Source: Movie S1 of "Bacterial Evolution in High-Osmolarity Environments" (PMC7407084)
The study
The authors passaged Escherichia coli (ancestor TC1407, derived from REL606) for 250 generations in minimal medium with added osmolytes, then compared growth, cell shape and genome sequences of evolved populations with the ancestor.

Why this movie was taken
It follows single cells of an isolate from a population evolved in 0.5 M sorbitol (So0.5-1). The isolate carries a 9-bp in-frame insertion in topA (DNA topoisomerase I) and a frameshifting 1-bp deletion in prc (a protease that processes penicillin-binding protein 3). From the text, the cells were most likely grown to stationary phase in DM2500 (Davis minimal medium with 2,500 mg/liter glucose, no added osmolyte) and filmed during outgrowth in DM2500; the caption itself does not name the medium. Cells sit on a 1% agarose pad at 37°C under a 100x oil objective. Single greyscale panel, apparently phase contrast, with no fluorescent marker mentioned. 184 frames; frame interval and scale are not given, and no clock or scale bar is visible in the first and last frames.

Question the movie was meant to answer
What do individual cells of this isolate look like, and how does their form change over time?

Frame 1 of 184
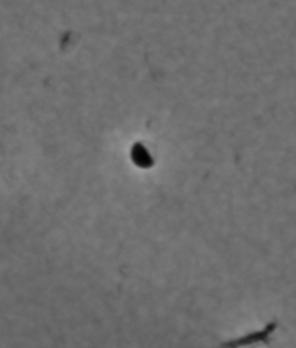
The system is a single Escherichia coli cell from a sorbitol-evolved isolate, probably just leaving stationary phase on fresh medium. In E. coli generally, turgor stretches a peptidoglycan wall that two machineries enlarge: the MreB-guided elongation complex with PBP2 inserts material along the sides and keeps the cell a rod, while the FtsZ-organised divisome with PBP3 builds the septum at midcell.

This isolate carries lesions that could affect both growth and form. Prc trims the C-terminus of PBP3 and, from other work, also helps degrade the wall-cutting endopeptidase MepS, so its loss could disturb wall synthesis or division. The topA insertion may alter DNA supercoiling, and with it the expression of many genes. The movie asks what shape results and whether it holds as the cell grows.

At the start, the cell is compact and far from a regular rod: one side bulges while the other is nearly straight, narrowing toward two unequal ends. Its uniformly dark phase contrast indicates a dense, intact cytoplasm, so it has not lysed, and no constriction is visible. The asymmetry suggests wall was laid down unevenly in earlier growth, though a tilted cell could exaggerate it. One frame cannot show whether growth has resumed.

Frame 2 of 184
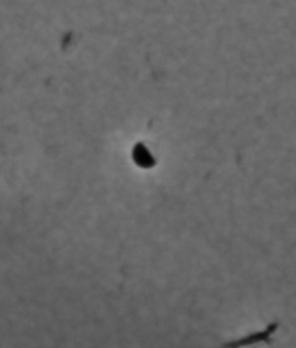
The cell shows no measurable growth or constriction over this single interval. It keeps its bulging side, its nearly straight side and its dense cytoplasm, and its small displacement is shared by everything around it, so it is not swimming. The slightly sharper look of one end is too small to separate from a change in focus.

Holding the same lopsided outline fits a shape fixed in the peptidoglycan, which turgor stretches but cannot quickly remodel, although a cell lying at a constant tilt would look the same. The lack of enlargement does not show that the cell is dormant. It may still be in lag, probably rebuilding ribosomes and wall precursors after stationary phase, or it may be growing too slowly to register between neighbouring frames of unknown spacing.

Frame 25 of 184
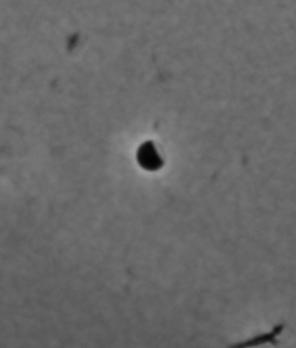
The cell is growing, though slowly, without becoming a rod: its dense body enlarges from the first frames and is larger by about a third, broadening in both directions as the curved side rounds out, with no constriction. The rise averages only 1–2% per frame, fitting a cell just coming out of lag, with wall insertion that is not confined to elongation along one axis.

The other side now suggests a different anatomy. The flat edge becomes notched by about frame 10, stays concave through frame 21, then straightens by frame 25. A faint arc beyond it seems to complete a round outline, enclosing a pale space. I therefore revise the earlier reading: the half-moon is probably the cytoplasm alone, pulled away from part of a rounder envelope, leaving an enlarged periplasm. A bright phase halo could mimic part of this.

Such shrinkage is known from starved E. coli; loss of Prc might contribute here by disturbing the envelope, since mutants lacking its adaptor NlpI also show cytoplasm withdrawn from the wall (PMC8386018). The straightening edge may mean the cytoplasm is starting to refill the space.

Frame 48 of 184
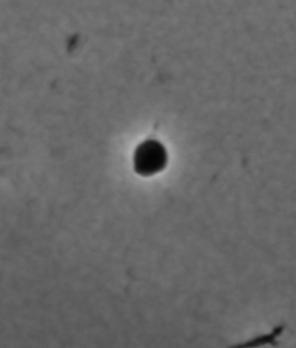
The cytoplasm has refilled the envelope. The half-moon keeps its straight edge while slowly enlarging through frame 38, then most of the pale space fills in a single interval, and by frame 40 the dense body is a complete disc. The overall outline hardly changes across that step, so the inner membrane most likely snapped back against a wall already there. This supports the enlarged-periplasm reading. A rolling cell could hide the gap, but the cell does not shift and the gap does not return.

Water entry could explain so abrupt a step, probably as renewed metabolism raised cytoplasmic solutes and turgor overcame whatever held the membrane away. Wall synthesis may also take part: recovering Vibrio cholerae spheroplasts first clear a one-sided excess of periplasm, which depends on wall synthases (PMC10602287). The body stays dark, so the cell has not lysed.

Growth then speeds up, with the body gaining about 22% over frames 40–48 against about 18% over frames 25–37. By frame 48 the cell is slightly angular, with a low bulge opposite the former gap. This suggests uneven wall expansion; there is still no rod axis or constriction.

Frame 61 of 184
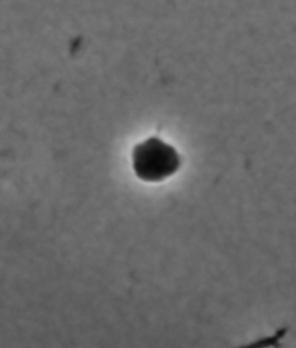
The cell is now growing quickly but unevenly: its projected area rises by roughly half in 13 frames, and new surface appears as lobes, not along a rod axis. One corner sharpens by frame 52, shoulders make the outline pentagonal by frame 55, and from frame 57 one flank pushes out into the broadest lobe. The cell becomes wider than before, so it is not elongating at constant width.

Turgor alone should round a uniform wall, so persistent corners imply that some patches are being inserted or cut faster, or yield more easily, than their neighbours. Poorly guided MreB/PBP2 synthesis, or excess MepS without Prc, could do this; the movie cannot distinguish them. The slightly paler, mottled interior might reflect flattening or dilution, and flattening would exaggerate the area gain.

A notch beside the broad lobe deepens through frame 59 but is shallower by frame 61. That argues against a committed septum there, although a partial, one-sided furrow remains possible.

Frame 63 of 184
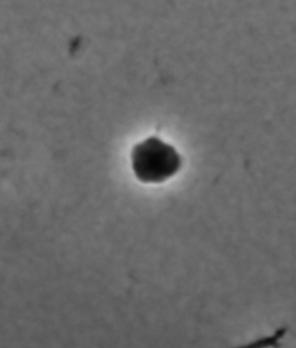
The cell keeps enlarging at about its recent pace and stays lobed: its outline expands slightly along both axes in two frames, with the same peaked corner, shoulders and broad flank lobe. The gain is only a few per cent in each direction, close to the limit of what the edge can show, but it fits the earlier trend and favours no rod axis.

Retention of the corners while the envelope expands suggests that they are built into the peptidoglycan and carried along as new material is added, rather than being passing dents that turgor would smooth out. The shallow dip beside the broad lobe does not deepen, so there is still no sign of a committed septum.

The interior mottling is stronger in frame 62 and fades again by frame 63, so it probably reflects focus or uneven thickness, which weakens my suggestion of cytoplasmic dilution. The body remains dense, with no sign of lysis.

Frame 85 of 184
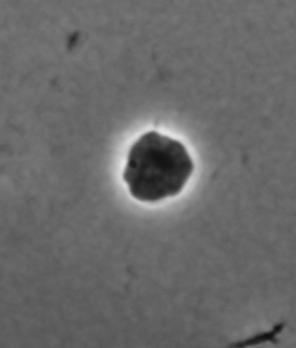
The cell is still growing without dividing: its projected area roughly doubles over these 22 frames, at a fairly steady pace, and it spreads in both directions. Mass synthesis and wall expansion are clearly active, so the missing steps are rod-shaping and completed septation.

Most corners are remodelled as the wall grows. Only one peak lasts throughout; the pentagon of frame 67 rounds by frame 74, a new point opposite the peak at frame 81 is blunted by frame 85, and a small lobe with a notch then appears on one flank. This corrects my view that the corners are fixed in the peptidoglycan: growth sites probably shift around the surface. The late notch could be an abortive furrow or a dip between bulges.

The interior becomes progressively paler and mottled, reviving flattening or dilution as explanations. A compact dark spot near the lobed flank is faintly visible from about frame 66, is clear by about frame 76 as the cytoplasm around it pales, and persists, perhaps a dense inclusion or an envelope infolding. The cell has not lysed.

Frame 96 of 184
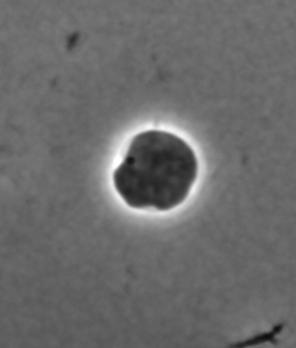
The cell keeps growing at about its earlier pace, with projected area up by roughly 40%, but its surface now sorts into smooth, bulging stretches and two places that lag behind. The long-lived peak rounds away and the far flank becomes an even arc, so even that corner was not permanent.

The small flank lobe of frame 85 broadens by frame 87. From about frame 89 a concavity beside it deepens, then persists next to the compact dark spot. This constancy ties the spot to the envelope, favouring an infolding or attached body over a free inclusion, though overlap in projection is possible.

A second edge, about a quarter-turn away, flattens by frame 87 and is notched by frame 96, with a pale strip bridging it. This may be the inner membrane lifting locally from the outer envelope, as at the start, although halo could mimic it. Misplaced, partial furrows would also fit; the dents do not face each other, so no single division plane is evident.

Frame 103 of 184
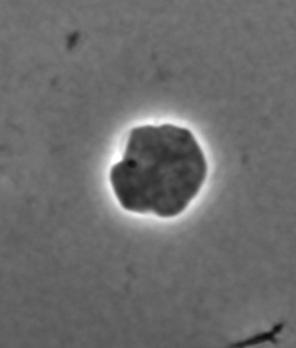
The cell keeps growing without dividing, slightly faster than before: its projected area rises by roughly 30% in seven frames. The smooth arc of frames 96–99 breaks into flat facets and corners by about frame 101, giving a roughly hexagonal outline that persists. Surface expansion has therefore become uneven again, probably as wall insertion or cutting shifts between patches. The interior also pales, so some of the area gain may be flattening rather than new volume.

The concavity beside the compact dark spot persists, and a faint line now seems to span it from shoulder to lobe. This supports an outer envelope bridging a locally withdrawn cytoplasm, though halo layering remains possible.

A shallow dip on the newly flattened edge lies roughly opposite the older notch by frame 103. My remark that no dents face each other no longer holds, but neither is deep and the older notch has not advanced, so this could be a weak, incomplete furrow or merely gaps between bulges. A second dark patch near a new corner fades by frame 103, unlike the persistent spot.

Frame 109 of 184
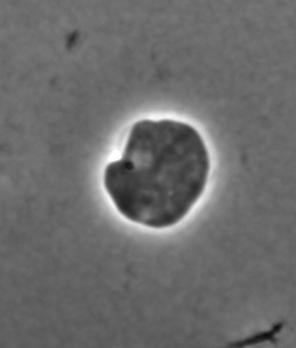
The cell keeps enlarging without dividing, its outlined area up by roughly a quarter in six frames, while much of its surface smooths. The hexagonal facets round into a broad arc, so these corners were temporary too. The lower notch flattens from about frame 105 and is gone from the outline by frame 109. The dip opposite sharpens around frames 107–108, then shallows, which weakens the idea of a furrow from both sides.

Where the lower notch was, a pale patch now lies just inside the edge. A second, rounder one beside the persistent dark spot grows from a faint haze to a distinct area by frame 109. These are probably low-density, fluid-filled pockets formed as inner membrane folds inward. In other work, spherical E. coli shape mutants make such vesicles, perhaps because membrane synthesis exceeds surface need, and they appear at low frequency in mutants lacking Prc's adaptor NlpI (PMC8386018). Local thinning or a fold above or below could look similar. The line bridging the concavity beside the spot persists, still fitting a withdrawn cytoplasm there.

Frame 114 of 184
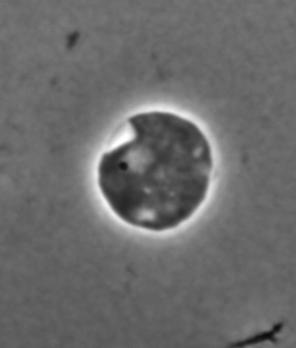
The cytoplasm abruptly reshapes the fluid space beneath its envelope between frames 109 and 110. It fills the notch beside the dark spot, while the remaining gap becomes a wedge near the shoulder that deepens through frame 114. The spot and the pale pockets keep their arrangement, so the cell did not roll. The envelope line now continues a nearly round outline across the wedge, strongly supporting a swollen periplasm over a true furrow. Inner membrane probably snapped outward, as around frames 38–40.

In the same interval the pocket beside the spot brightens sharply, so some of the displaced fluid may have been enclosed in it; recovering Vibrio cholerae spheroplasts engulf excess periplasm in a comparable way (PMC10602287). The lower pocket brightens too, so a focus change may contribute.

The dark spot now lies inside the cytoplasm, away from the gap, so I withdraw the argument that it is tied to the envelope there; an internal inclusion is as likely.

A tiny pale body appears above the lower pocket at frame 110, and another pocket emerges near the opposite flank by frame 111 and grows, which fits accumulating internal vesicles. The cell, still undivided and dense, gains roughly a fifth in outlined area and rounds up.

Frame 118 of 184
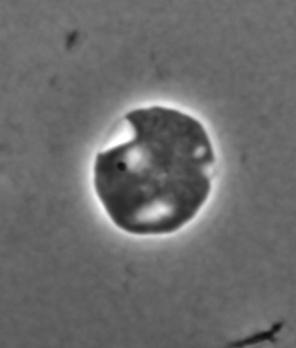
The cell's internal fluid spaces are enlarging and probably merging. Near the lower edge, the main pale pocket and a fainter neighbour are separate at frame 115, but by frame 116 one elongated pocket spans both positions and then persists. The abrupt step fits fusion of two membrane-bound vesicles better than slow filling, although one folded compartment coming into focus could look similar. A rim of dense cytoplasm still separates this pocket from the envelope in projection.

The pocket beside the dark spot also grows more distinct, and the small one near the opposite flank becomes sharply rounded. Next to that one, a pale haze at the edge opens into a notch by frame 118, with a faint line continuing the outline across it. This is probably a second periplasmic swelling, while the older wedge grows by about half, well ahead of the cell itself.

Projected area rises by roughly 15%, some of it now fluid-filled space rather than cytoplasm. The rest stays dense, with no lysis or division.

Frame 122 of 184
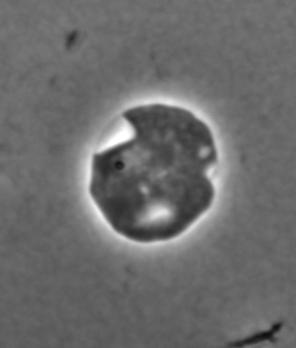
One of the cell's internal fluid spaces largely disappears while the others persist, so these compartments can lose fluid or shift as well as accumulate. The pocket beside the dark spot fades sharply by frame 119 and is only a diffuse haze from frame 120. The spot, the lower pocket and the small flank pocket stay distinct, arguing against a general focus change. The pocket may have drained into the neighbouring periplasmic wedge if it was a vesicle fusing with, or a fold continuous with, the inner membrane. The wedge enlarges only in step with the cell and without a matching jump, so movement of the pocket above or below the focal plane is equally possible.

The tiny pale body above the lower pocket, visible since frame 110 but dim around frames 118–119, sharpens again from frame 120, so it is probably a small, lasting vesicle drifting through the focal plane. The flank notch also deepens, supporting local periplasmic swelling. Projected area rises by roughly 15%, and corners return on the lower half, so wall expansion is again uneven. The cell remains undivided and unlysed.

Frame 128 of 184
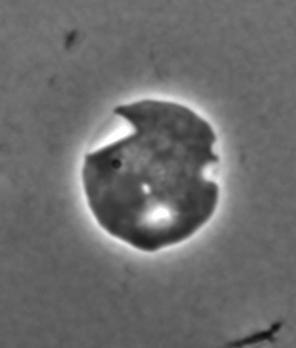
The cell appears to be returning one internal fluid pocket to its periplasm. The rounded pocket near the flank sits inside the cytoplasm at frame 122, reaches the edge and loses its outer rim by about frames 124–125, and is a shallow notch beside the older one by frames 127–128. This fits a vesicle fusing with the inner membrane, and makes similar drainage of the pocket beside the dark spot more plausible. A fold already open to the periplasm, or a pocket sliding sideways under the envelope, could look the same.

A narrow tongue of cytoplasm still reaches the envelope between the two notches, so the inner membrane is probably held there while fluid collects on either side. The older notch rounds and widens, and the wedge lengthens under a pointed cytoplasmic lip. The lower pocket becomes more compact and distinct.

Projected area rises by roughly 15–20%. The corner on the wedge side rounds off while a new point forms at the lower edge, so uneven wall expansion continues, without division or lysis.

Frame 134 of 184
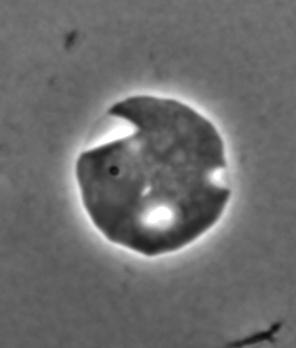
The cell is smoothing out one periplasmic swelling while its other fluid spaces persist or grow. The shallow flank notch, left when the internal pocket reached the edge, shrinks over several frames and is gone from the outline by frame 134. Its older neighbour remains, now bordered on the far side by a sharp cytoplasmic lip that first appears at frame 129. If the closing notch was an opened vesicle, its membrane has probably flattened into the inner membrane, with its fluid spreading through the periplasm. The gradual closure contrasts with the abrupt snap near frame 110, and spreading of the envelope could help pull it flat.

The lower pocket becomes larger and rounder, mostly between frames 131 and 133, suggesting vesicle filling, although a focus shift may exaggerate it. The tiny body above it elongates, and a new haze near the wedge tip may be another pocket forming.

Projected area rises by roughly 15–20%, and the lower point persists. The dense cytoplasm shows no lysis or division.

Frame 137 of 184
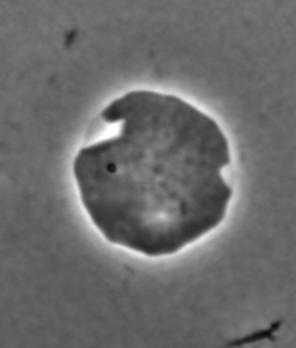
The cell's fluid spaces are now shrinking together as its cytoplasm spreads back toward the envelope. The wedge shortens and its sharp inner tip becomes blunt, then square, by frame 137, while the cytoplasmic lip above it thickens. The flank notch becomes shallower, and the envelope line still bridges both gaps, so inner membrane is probably advancing beneath a wall already in place.

The lower pocket drops sharply at frame 135 and is only a weak patch by frame 137, and the tiny body above it disappears. Water moving into the cytoplasm could drive periplasmic refilling, with vesicles draining by fusion or through existing openings. A focus shift could dim the pockets, but it would not readily reshape the wedge while the dark spot stays sharp. The haze near the wedge tip is gone by frame 135, which weakens my suggestion of a new pocket there.

Projected area rises by only 5–10%, so much of the refilling precedes comparable envelope growth. The cell remains undivided and unlysed.

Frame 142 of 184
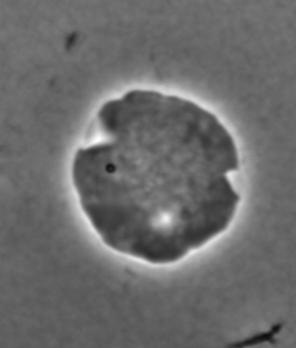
The cell's return of fluid from beneath its envelope stalls and then begins to reverse. Cytoplasm keeps filling the wedge through frame 139, turning the narrow lip into a broad, rounded shoulder and leaving only a short gap. From frame 140 the wedge's tip creeps inward again, and by frame 142 the flank notch is sharper and the lower pocket, faint until frame 141, is compact and distinct.

The near-simultaneous return suggests that the cytoplasm and fluid spaces are trading water, perhaps as turgor fluctuates against an envelope that keeps expanding. The lower pocket's sudden brightening could be a focus change, so I would temper my earlier suggestion that it had drained: it may have moved out of focus. The wedge's reshaping is harder to explain that way.

Projected area rises by roughly 10%. That is about 2% per frame, half the relative rate of frames 96–114, so growth is slowing in proportion to the cell's size, perhaps because synthesis no longer keeps pace. Shallow dips appear in the upper and lower margins, so wall expansion remains uneven. None is a committed septum, and the cytoplasm stays dense.

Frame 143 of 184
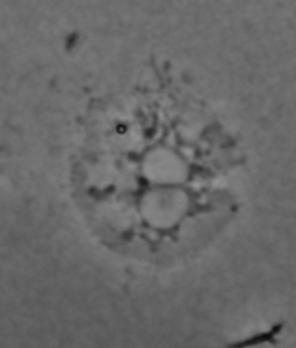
The cell lyses within this single interval: its dense cytoplasm and bright phase halo vanish together, while the surroundings stay in focus. Its wall has almost certainly ruptured, letting turgor expel the contents. Fragments lie beyond the margin opposite the lower pocket and the inclusion has shifted that way, so the breach was probably there, while a faint empty envelope still traces the other side. No bulge marked a weak point beforehand. In a near-spherical cell, wall tension rises with radius at a given turgor, so unevenly built wall, perhaps overcut without Prc, could fail as the cell enlarges.

Two large, thin-rimmed vesicles remain, pressed together along a flat contact and about as pale as the medium. The lower one overlaps the former pocket, supporting internal vesicles, but they may instead have swollen or resealed from membrane fragments during lysis. The inclusion's displacement confirms that it was not fixed to the envelope near the wedge.

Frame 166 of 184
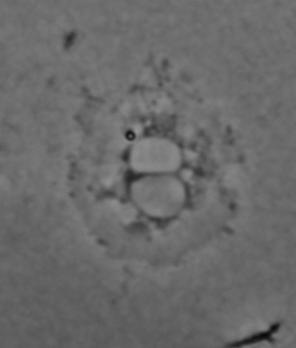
The cell is now an inert ghost: no dense, growing cytoplasm returns, and nearly all the change comes early, as its remains settle after rupture. By frame 147 both vesicles are wider, while debris has gathered around them and the inclusion lies closer to the upper one. Water entry could swell sealed vesicles, but flattening beneath the agarose as the cell collapses would also enlarge their projection.

Slow relaxation follows. The lower vesicle's pointed end rounds and its height decreases slightly, while the upper becomes more box-like; a small pale body beside their contact also becomes distinct. The vesicles neither burst nor merge, so their membranes are probably closed and near osmotic balance, with adhesion or confinement maintaining the flat contact. The lower interior stays slightly darker, perhaps from retained solute or overlying material.

The faint envelope outline persists, consistent with a torn peptidoglycan sacculus and outer membrane that kept much of their form without turgor. The inclusion also remains intact, so it is not simply soluble cytoplasm.

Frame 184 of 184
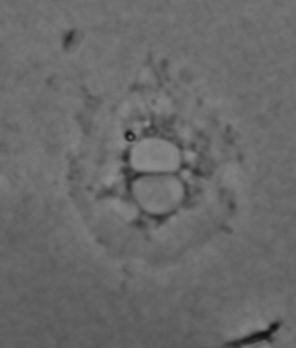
The ghost stays lifeless, and its membranes relax only slightly. The two vesicles settle into a fuller contact: the dark wedge at one end of their junction narrows, most clearly in the last frames, as the lower vesicle's sloping shoulder flattens along its neighbour. The lower vesicle also becomes slightly smaller, while the upper one's top becomes more domed. Slow adhesion plus a little water loss or leakage could do this, as could settling under the agarose; a small focus drift may contribute. Neither vesicle bursts or fuses with the other, so both membranes probably remain closed. The inclusion stays beside the upper vesicle.

For the question behind the movie, this cell left lag and grew into a large, lobed near-sphere, formed probable periplasmic swellings and internal vesicles, and lysed without ever becoming a rod or dividing. Its mass growth thus outlasted control of wall shape and septation. One cell cannot show whether topA, prc or both are responsible, or how typical this fate is of the isolate.

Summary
E. coli keeps its form by coupling mass growth to guided wall insertion and septation; in this cell growth continued while both forms of control failed. Frame interval is unknown, so times are frame numbers. The cytoplasm began as a half-moon, probably withdrawn from part of a rounder envelope, and refilled it abruptly at frames 38–40. Growth was slow but visible within the first ten frames, sped up after the refill to about 3–4% in area per frame, and slowed to about 2% per frame before lysis. Lobes and corners formed and were remodelled (frames 48–109), so wall expansion was uneven and its sites probably shifted. A probable periplasmic gap reopened from about frame 89; from about frame 109 such swellings and internal vesicles enlarged, merged, drained and reopened as the cell became a near-sphere, with a projected area about 40-fold above the starting dense body by frame 134 and nearly 50-fold by frame 142. No septum was completed. Between frames 142 and 143 the cell lysed, probably because its wall ruptured. Two closed vesicles, an inclusion and a faint envelope remained through frame 184.

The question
The movie answers the question partly. For this one cell the answer is clear: it starts small and lopsided (frame 1), becomes a lobed body (frame 63), then a very large, near-spherical cell with fluid-filled spaces (frames 114 and 134), and lyses (frame 143). It never shows a rod axis or a completed division.

What the movie cannot show is how typical this is. There is one cell, no ancestor alongside it and no single-mutant control, so neither topA nor prc can be assigned the cause. A cell this abnormal also cannot represent a lineage that must divide to persist. The filming medium is uncertain too.

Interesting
1. The cytoplasm and the fluid spaces seem to exchange water: gaps closed abruptly near frames 39 and 110, and several shrank then returned in frames 135–142. This could reflect fluctuating turgor and excess inner membrane. Recovering Vibrio cholerae spheroplasts engulf a one-sided excess of periplasm (PMC10602287), and E. coli lacking Prc's adaptor NlpI shows withdrawn cytoplasm and occasional internal vesicles (PMC8386018). I am fairly confident of the periplasmic gaps, less so of exchange. Test with periplasmic and cytoplasmic fluorescent proteins, a membrane dye and osmotic shifts.

2. Lysis came without a visible bulge, at great size and as relative growth slowed. Wall tension rising with radius, or overcutting without Prc, could explain it; this is a guess. In other work prc mutants fail to grow at low osmolality at 42°C, partly because the wall-cutting enzymes MepS and MltG accumulate (PMC7481392); this cell was at 37°C. Test by restoring prc or topA separately, deleting mepS or mltG, adding sorbitol, and tracking wall insertion with fluorescent D-amino acids.

3. A compact dark inclusion, faintly visible from about frame 66, outlasted lysis, so it is not simply soluble cytoplasm. It may be aggregated protein, polyphosphate or condensed membrane; its persistence is certain, its identity unknown. Test with an IbpA reporter, polyphosphate and membrane stains, or cryo-electron tomography.

